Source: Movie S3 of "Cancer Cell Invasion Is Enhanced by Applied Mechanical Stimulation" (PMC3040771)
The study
The authors embed small paramagnetic beads in a collagen/fibronectin gel, tug on them with a rotating magnet, and test whether this mechanical stimulus affects how cultured cancer cells invade the gel.

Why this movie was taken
It is a reference for judging whether the magnet's pull on the beads is physiologically reasonable. Mouse embryonic fibroblasts (MEF) are embedded in the matrix with the fluorescent beads (1–2 µm); no magnet is mentioned for this recording. The beads mark positions in the gel; no cell label is mentioned. Single greyscale panel, 40X objective, 30 images taken every 2 min (about 1 h); the file holds more frames than that, so the match of frames to time is unsure. The caption gives 1 pixel = 0.4 µm, which may not hold for this resized file. No clock or scale bar is seen in the first and last frames. The related figure describes phase images with corresponding bead fluorescence; which channel is shown here is not stated.

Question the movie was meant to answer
Do beads in the gel change position near a fibroblast over time, and if so where, how far and in which direction?

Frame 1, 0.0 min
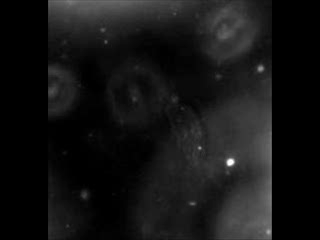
Mouse embryonic fibroblasts are embedded here in a collagen/fibronectin gel, where the fluorescent beads act as position markers for the fibre network. In such gels, fibroblasts are known to grip the fibres through integrins, which link to actin at adhesions. Myosin II contracts that actin and pulls the fibres toward the cell, so beads lodged among them should be carried along, most strongly close to the cell. With no magnet mentioned, this movie probes how far a cell's own traction can displace the matrix, the natural yardstick for the magnetic tug.

At the start, the gel holds sparse beads at several depths: a few are compact and sharp, while the large ringed discs are most likely beads far out of focus, not cells. The best candidate for a fibroblast is the faint, granular, elongated patch with one small bead at its flank and a much brighter bead, or bead cluster, a short distance beyond. No cell label is mentioned, so its outline is uncertain, and the broad haze nearby could be out-of-focus cells or beads. A single frame cannot show whether the matrix is already under tension. Beads moving toward the patch while distant ones stay put would suggest local traction; a shift shared by all would suggest drift.

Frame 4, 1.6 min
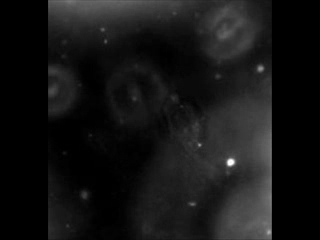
The likely fibroblast is now pulling or carrying material along its long axis. The bead at its flank shifts by just under its own apparent width, away from the bright bead and toward the patch's far end, and the granular texture beside it rearranges. Two small beads at that far end move roughly the same way, by less. Most other beads, including the nearby bright one, barely move, so stage drift cannot account for the shift.

Actomyosin contraction transmitted through adhesions could do this, but the beads at the far end move outward rather than in toward the patch's middle. That weakens a simple picture of both ends pulling inward, and fits better a whole-cell shift or trailing-end retraction, with the flank bead carried by attached fibres or by the cell itself. The bright bead's stillness suggests the pull fades quickly or misses those fibres. The shift comes as a single late step, perhaps one 2-min acquisition interval, so its true speed is unresolved.

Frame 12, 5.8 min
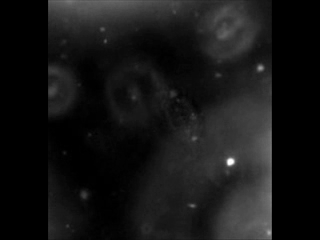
The likely fibroblast keeps translocating along its long axis, away from the bright bead, and its rear advances faster than its front. The flank bead and the interior granules move together by roughly two to three bead widths, while the bead at the leading end goes the same way by about half as much. The cell therefore seems to shorten slightly, as expected if myosin II draws up the trailing end. Because the flank bead keeps pace with the granules and blurs as it goes, it is probably bound to or inside the cell, so it reports cell movement more than gel strain.

The matrix responds less. An elongated bead well behind the cell shifts the opposite way by about half its own thickness during the first of two steps and then holds, and faint trailing material toward the bright bead fades. Together these suggest rear adhesions letting go and tensed fibres recoiling, though focus change could contribute to the fading. The bright bead barely moves, again arguing against drift. The leading bead still shows no inward pull at the front.

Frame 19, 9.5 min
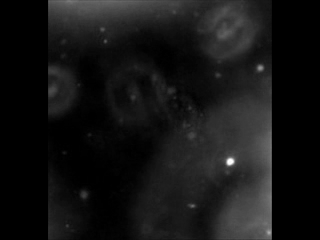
The likely fibroblast keeps moving along its axis, away from the bright bead, but its front now keeps up with its rear. The flank bead and the leading-end bead each advance by roughly half to one bead width, so the distance between them hardly changes. The slight shortening inferred earlier has therefore paused, as expected if rear retraction is now matched by advance at the front. The granules travel the same way and regroup, which fits vesicles or organelles being rearranged inside a moving cell. The flank bead also becomes dimmer and broader, probably because it is shifting in depth.

The surrounding gel barely responds: the bright bead, the elongated bead behind and the distant beads hold nearly still, so the earlier recoil does not continue. Traction strain is thus local or too small to see here. A faint streak ahead develops a brighter spot, possibly a leading process or a bead drawn along it. Motion comes in two steps after an unchanged stretch, probably reflecting the acquisition interval rather than pauses by the cell.

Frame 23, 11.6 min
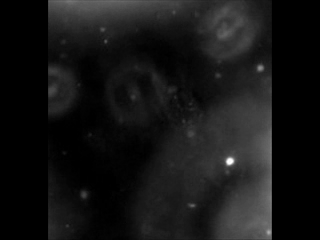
The likely fibroblast makes one more small advance, and its interior now moves further than its rear. The flank bead shifts by only about a quarter of its apparent width toward the leading end, while the granules appear to move about twice as far and regroup into new pairs. That loosens the earlier idea that bead and granules travel as one: the bead may be held back by fibres or rear adhesions while vesicles or organelles are carried forward, although the granules are hard to match one-to-one across the step.

The leading-end bead barely advances and becomes fainter and more spread, probably shifting in depth. The brighter spot in the streak ahead merges into an even band, making a bead drawn along it less likely; a cell process or focus change remains possible.

The bright and elongated beads behind move only marginally, and distant beads hold still, so matrix strain remains unresolved. Everything again changes in one late step, consistent with a single acquisition interval.

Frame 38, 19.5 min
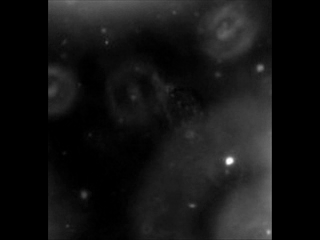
The likely fibroblast is now stretching: its front keeps advancing while its rear stalls. The two spots at the leading end move on, away from the bright bead, by roughly one small bead width, but the flank bead stays in place and fades, so the distance between them grows by nearly a tenth. This reverses the earlier shortening and suggests that rear adhesions, or fibres attached to the flank bead, are holding while the front protrudes.

For the first time the gel ahead is clearly drawn in. From about 14 to 17 min a pair of small beads well in front shifts by nearly half a bead width toward the cell and then holds, and a fainter spot nearer the cell moves the same way by a similar amount. Beads to the side hold still, which argues against drift. Front adhesions are probably pulling fibres rearward, although focus or slow gel relaxation could contribute.

Behind the cell, the bright bead edges inward only marginally in this interval, but its small steps since about 4 min all point the same way and now total about a quarter of its width. The cell therefore seems to strain the gel at both ends. The granules dim and disperse within a darker, rounded area with a clearer edge, probably a cell body shifting in depth.

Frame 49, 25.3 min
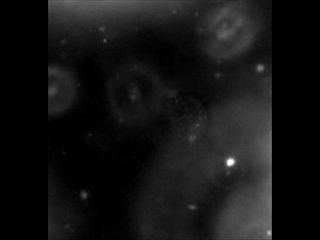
The likely fibroblast seems to lose its grip at the front and spring back toward its rear, while the stretched gel relaxes at both ends. After little change until about 23 min, the reversal comes in the last two steps, the second larger: the two leading spots move toward the bright bead by more than one small bead width, and the flank bead shifts the same way by about two-thirds of its width.

The bead pair ahead recoils away from the cell, shared about equally between those two steps and nearly twice as far as it had been drawn in since about 12 min, so it passes its position at the start of the movie. The streak linking the cell to that region fades. Behind, the bright bead gives back its inward creep and the elongated bead also moves away from the cell. Beads to the sides barely move, which argues against drift or a magnification change.

This opposite recoil strengthens the reading that actomyosin traction had tensed the gel, probably from before recording began; failure of front adhesions, or a drop in contractility, probably released it. Granules brighten near the flank bead, perhaps carried rearward, though refocusing could contribute. Whether the cell has repolarised is unclear.

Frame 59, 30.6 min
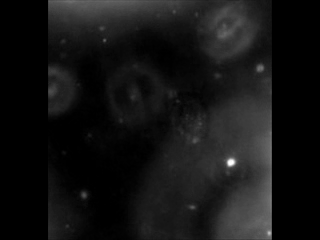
The likely fibroblast continues its reversal, but only at the former rear: that end shifts toward the bright bead while the former front holds. In two steps, the second larger, the flank bead moves by about half its apparent width, whereas the two leading spots shift only marginally. The distance between the ends grows by about a twentieth, so the recoil at the front has largely ended. The former rear may be relaxing further or starting to protrude, but one short shift cannot establish repolarisation.

The granules first dim, then reappear more numerous and spread through a clearer oval body. They are probably vesicles or organelles rearranging, though the flank bead sharpens at the same time, so part of this is likely a change in cell depth or focus.

The gel adds little. The bright bead and the pair ahead edge away from the cell at most marginally, and other beads hold nearly still. No inward pull has resumed, so traction probably remains low or below what these beads can resolve.

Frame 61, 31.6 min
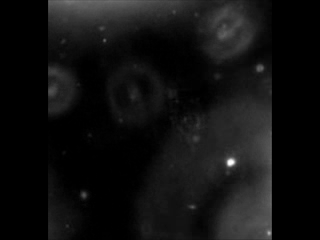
The likely fibroblast's former rear stops extending toward the bright bead and draws back slightly, while the former front stays nearly in place. The flank bead shifts by about a quarter of its apparent width, partly forward and partly sideways, undoing some of its last movement and shortening the distance between the ends only slightly. That weakens the earlier suggestion that this end was starting to protrude; a brief relaxation or fluctuation of the cell edge now seems at least as likely.

The flank bead also dims and spreads a little, and the granules lose contrast and regroup into a looser cluster. The whole field darkens in the same step, so exposure or contrast explains most of the dimming, and these changes are not good evidence that the cell has shifted in depth. The new grouping of granules, probably vesicles or organelles, is harder to explain by brightness alone.

The bright and elongated beads edge toward the cell by too little to count as traction, and the pair ahead holds still. The gel therefore shows no renewed pull, and a single small step cannot establish a change of polarity.

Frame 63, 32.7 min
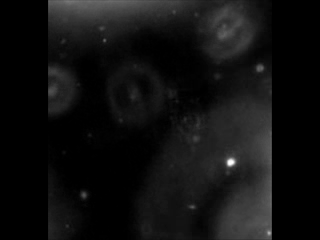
The likely fibroblast and the gel around it show no resolvable change over this minute. The flank bead, the granule cluster and the two spots at the former front all keep their places, and the bright bead, the elongated bead and the pair ahead stay put as well. The flank bead and the whole field also remain as dim as at 31.6 min, so nothing new is learned about the cell's depth.

Even the granules keep the same arrangement, although vesicles or organelles in a living cell would normally be expected to jostle within a minute. These frames therefore probably repeat a single 2-min acquisition, and the stillness is not good evidence that the cell has paused. The interval cannot show whether the former rear is settling or about to move again, and it adds no sign of renewed traction on the gel.

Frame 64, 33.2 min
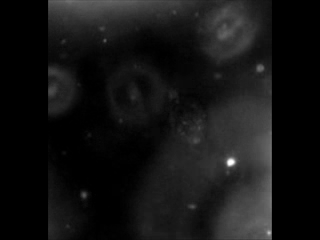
The likely fibroblast resumes its shift back toward the bright bead, this time with both ends moving together. The flank bead moves by about a quarter of its apparent width and the nearer of the two former-front spots by a similar amount, so the cell barely changes length. The granules regroup further rearward, closer to the flank bead. The draw-back at 31.6 min therefore looks like a brief fluctuation, and the cell body, or the fibres it is attached to, is probably still settling rearward after the loss of front traction. Active migration with reversed polarity is possible, but one small step cannot show it.

The gel adds no clear pull: the bright bead holds still, and distant beads shift together by a far smaller amount, probably slight drift. The whole field brightens again and the elongated bead softens, so exposure and focus may explain part of the granules' new pattern. This sudden step after stillness supports the idea that the preceding frames repeated one acquisition.

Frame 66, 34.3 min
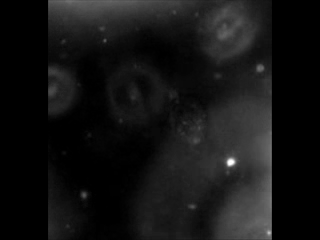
The likely fibroblast and the surrounding gel show no resolvable movement over this minute. The flank bead and the two former-front spots stay where the last rearward step left them, so the cell body neither settles further toward the bright bead nor springs forward again. The bright bead, the elongated bead behind and the pair ahead also hold their places, giving no sign of renewed traction or further recoil in the gel.

The granules keep the same arrangement and lose only a little contrast, too little to indicate that vesicles or organelles have moved. As at 32.7 min, this probably means one 2-min acquisition is being repeated, so the stillness says little about whether the cell has paused. The rearward shift at 33.2 min has at least not reversed, but whether it was passive settling or the start of migration with reversed polarity remains open.

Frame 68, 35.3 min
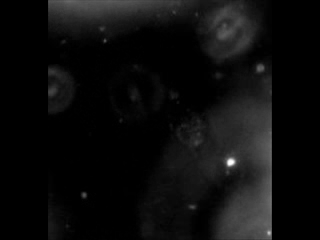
The likely fibroblast shifts again toward the bright bead, with its interior and former rear moving slightly further than its former front. After no change until 34.8 min, the flank bead moves by about a third of its apparent width in a single step. The granules move the same way, perhaps further, and regroup into a looser ring beside it. The two former-front spots follow by rather more than half as much, so the distance between the ends grows by only about a fiftieth, close to what can be resolved.

This second rearward step makes a random edge fluctuation less likely. The cell body could still be settling after losing front traction, or the former rear could be starting to pull it along. Reversed polarity would predict the bright bead being drawn toward the cell, but that bead and the pair ahead hold still, so no traction is resolved.

The whole field darkens at once, so the fading of faint beads and haze probably reflects exposure or contrast rather than gel movement, and the granules' new pattern may be partly affected.

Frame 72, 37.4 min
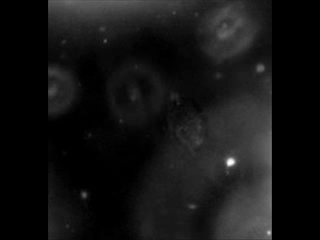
The likely fibroblast's former front now edges toward the bright bead while its former rear holds almost still, so the cell body shortens very slightly. After no change through 36.4 min, the two former-front spots move rearward by about a quarter of a small bead's width, and the flank bead shifts no more than marginally. This reverses the small lengthening at 35.3 min, as expected if the front is catching up with a body that moved first. Slow contraction or passive settling could each do this.

The granules keep much of their loose ring beside the flank bead but lose contrast. The cell's darker margin is easier to see, and a faint thin line appears at the former rear, possibly a process, though too weak to call protrusion.

The bright bead and the pair ahead hold still, so no traction is resolved. The background brightens and faint distant beads reappear in place, supporting an exposure or contrast change, not gel movement, for the earlier darkening.

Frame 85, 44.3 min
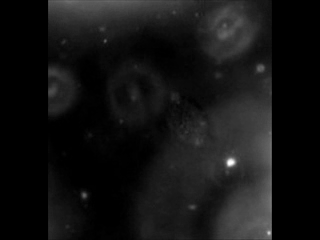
The likely fibroblast has stopped travelling, but its interior keeps rearranging. The flank bead wavers slightly across three small steps and ends almost where it began, and the two former-front spots hold position while the smaller one fades. The settling toward the bright bead has therefore paused, and the small catch-up by the former front does not continue.

Within this nearly stationary outline, the loose ring of granules breaks up by about 41 min into finer bright and dark specks. One distinct spot shifts sideways and away from the flank bead. These are probably vesicles or organelles moved by motors and cytoplasmic flow, although a nearby isolated bead becomes ringed, so a focus change probably contributes. The thin line at the former rear disappears, weakening the idea of a process there.

The bright bead and the pair ahead hold still; the elongated bead moves only marginally, slightly away from the cell. No inward traction is resolved, and reversed polarity gains no support.

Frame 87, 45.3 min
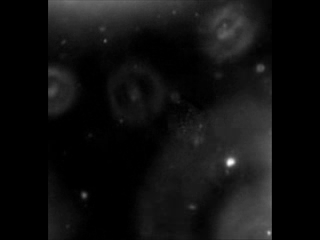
The likely fibroblast stays in place as a whole while its contents keep rearranging. The distinct spot that had moved away from the flank bead now comes back toward it by about half its own width, shortening the gap between them by nearly a fifth, and looks smaller and sharper. The surrounding granules regroup as well. A change of direction between steps fits a vesicle or organelle carried by motors or cytoplasmic flow better than steady transport, although a spot shifting in depth could be mistaken for another.

The flank bead moves only slightly, toward the cell interior and away from the bright bead. This is within its recent wavering, so it does not show renewed contraction, and the former-front spots barely move. The dark margin and granules lose contrast as the broad haze dims, so exposure or focus probably explains part of the new pattern.

The bright bead, the elongated bead and the distant beads hold still. The gel therefore shows no resolvable traction, and reversed polarity still lacks support.

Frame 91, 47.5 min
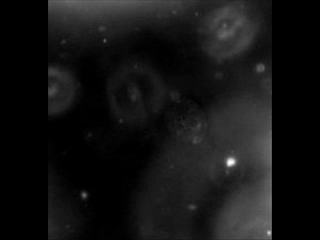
The likely fibroblast still stays in place while its interior takes on another arrangement, and its rounded body becomes easier to make out. Nothing changes through 46.4 min, and then one step brings the whole difference. The distinct spot beside the flank bead gives way to a small broken ring, and the granules around it regroup within a darker area with a clearer curved margin. Vesicles or organelles may have moved again, or the cell body may have rounded slightly.

Brightness and focus are strong competing explanations. The whole field brightens back in the same step, which would by itself make the margin easier to see, and the flank bead turns from a blur into a small ring as distant beads and large out-of-focus discs change their patterns. The new margin therefore cannot be read as a shape change by itself.

The flank bead and the former-front spots shift only marginally, and the bright bead, elongated bead and side beads hold still. The cell therefore shows neither renewed travel nor resolvable traction on the gel, and the pause seen since about 40 min continues.

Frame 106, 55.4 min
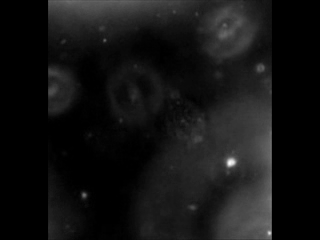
The likely fibroblast still does not travel, but its interior keeps turning over. The spot nearest the flank bead holds until about 51 min, then moves away from it toward the former front, almost all in a single step near 53 min, widening the gap by nearly a quarter and staying there. The other granules scatter and regroup with each acquisition. If it is the same spot throughout, this fits a vesicle or organelle moved by motors or cytoplasmic flow, but one step does not show sustained transport. Focus probably contributes to the pattern, since the flank bead loses its ring and an isolated bead well away from the cell becomes more clearly ringed.

The flank bead broadens and ends about a third of its blurred width to one side, with no net travel along the cell's axis. The larger former-front spot holds, while the smaller one separates slightly from it, toward the cell interior. The curved margin fades and returns, weakening the idea that the body had rounded.

The bright bead, elongated bead and distant beads stay put, so no renewed traction is resolved. The cell's late activity is internal, with little force reaching these beads.

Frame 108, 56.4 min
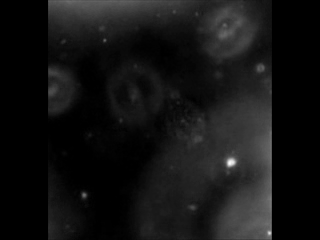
The likely fibroblast and the gel around it show no resolvable change over this minute. The flank bead, the two former-front spots, the bright bead, the elongated bead and the pair ahead all keep their places, so the cell neither resumes travel nor pulls detectably on the fibres.

Even the granules hold the same arrangement, and the spot that had stepped away from the flank bead goes no further. Because these granules had regrouped at nearly every recent acquisition, a sudden halt of vesicle or organelle movement is unlikely. As at 32.7 and 34.3 min, the frames probably repeat a single 2-min acquisition. The stillness therefore cannot show whether that spot has stopped, and it adds nothing for or against renewed traction.

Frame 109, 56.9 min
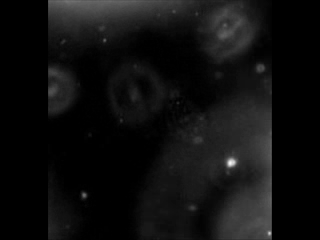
The likely fibroblast's interior rearranges again while the cell stays in place. One of the two clearest granules gives way to fainter, scattered specks, but the spot that had stepped away from the flank bead remains recognisable near its last place, slightly dimmer and a little further toward the former front. If it is the same spot, a vesicle or organelle may be inching on by motors or cytoplasmic flow, although this small step is close to what can be resolved. The whole field darkens in the same step, so exposure explains part of the fading of granules and haze, and focus may contribute.

The flank bead shifts by only about a tenth of its apparent width, outward from the granules, which is within its recent wavering. The smaller former-front spot sharpens without moving, and the larger one, the bright bead and the elongated bead hold to within a pixel, so neither renewed travel nor traction on the gel is resolved. This sudden change supports the reading that the preceding still frames repeated one acquisition.

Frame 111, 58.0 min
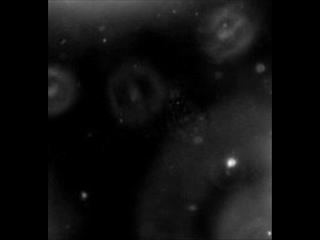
The likely fibroblast and the gel around it show no resolvable change over this last minute. The flank bead, the former-front spots, the bright and elongated beads and the pair ahead all keep their places, and the faint granules hold the pattern they took up at 56.9 min. Since those granules had regrouped at nearly every recent acquisition, the frames probably repeat one 2-min image again. The stillness therefore does not show that vesicle or organelle movement has stopped, nor whether the spot nearest the flank bead would have moved on.

The cell ends this interval without resumed travel or resolvable traction. Across the movie, the clearest sign of matrix strain remains the inward shift of the bead pair ahead and of the bright bead behind by about 20 min, and their opposite recoil by 25.3 min. The flank bead moved further, but it probably reported movement of the cell itself more than strain in the gel.

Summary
Fibroblasts move through collagen/fibronectin gel by gripping fibres through integrin adhesions and pulling on them with actomyosin, so beads can report cell movement or matrix strain. No cell label is mentioned, so the granular patch is only a likely fibroblast. The file holds 30 distinct images, as the caption says, so still stretches are repeats of one 2-min acquisition. From 0 to about 12 min the flank bead and granules moved along the patch's axis, away from the bright bead; the rear led at first, then stalled while the front went on and the patch lengthened until about 21 min. From about 4 to 21 min the bright bead behind, and from 14 min the bead pair ahead, crept toward the patch, as expected of traction at both ends. By 25.3 min the leading spots sprang back and both gel markers recoiled, probably because front adhesions failed or contractility fell. The patch settled rearward in small steps until about 37–40 min, then stopped travelling. Granules, probably vesicles or organelles, kept rearranging to the end, though slow focus drift and field-wide brightness changes contributed.

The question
Yes for bead movement, partly for its meaning. By 19.5 min the flank bead had moved about 16 pixels, nearly six of its initial half-maximum widths, along the patch's axis away from the bright bead; by 33.2 min it had returned half that distance and stayed near there to 58.0 min. The leading spots followed a similar path. Gel beads moved much less: the pair ahead and the bright bead were drawn in by about 2 pixels by 21.6 min, then moved out by 2–3 pixels by about 27 min. Far beads to the sides shifted by half a pixel or less at the recoil, so drift cannot explain it. At the caption's 0.4 µm per pixel this is about 6–7 µm for the flank bead and 0.7–1.2 µm for the gel; if this file was shrunk two-fold, about twice as much. Either way the gel displacements lie in the lower half of the 0.5–5 µm reported for magnet-pulled beads in Movie S1. Whether the flank bead reports matrix or cell remains unresolved.

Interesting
First, the pair ahead recoiled past its starting position and stayed there through 58.0 min. The gel was perhaps already under tension at the start, so displacements measured from the first frame would underestimate traction. Fibroblasts are known to contract cyclically in fibrillar matrix (PMC6478854), and this could be one pull and release. Sure of the shift, less of its cause; blocking myosin or detaching cells at the end would give the unstressed reference.

Second, the elongated bead moved away from the patch, by about half its visible length in total, mainly in two bursts: within the first 4 min, as the patch's rear drew in, and by 25.3 min, with the front's recoil. It held still while the other gel beads were drawn in. It may report fibres released each time the cell let go, or another cell's pull. Fairly sure of the timing, unsure why; a wider field with labelled cells and a cell-free gel would separate these.

Third, granules kept regrouping after travel stopped around 40 min, suggesting that internal transport continues without net migration. Low confidence, because focus and brightness varied; labelled vesicles imaged in confocal stacks, with microtubules disrupted in some cells, would test it.

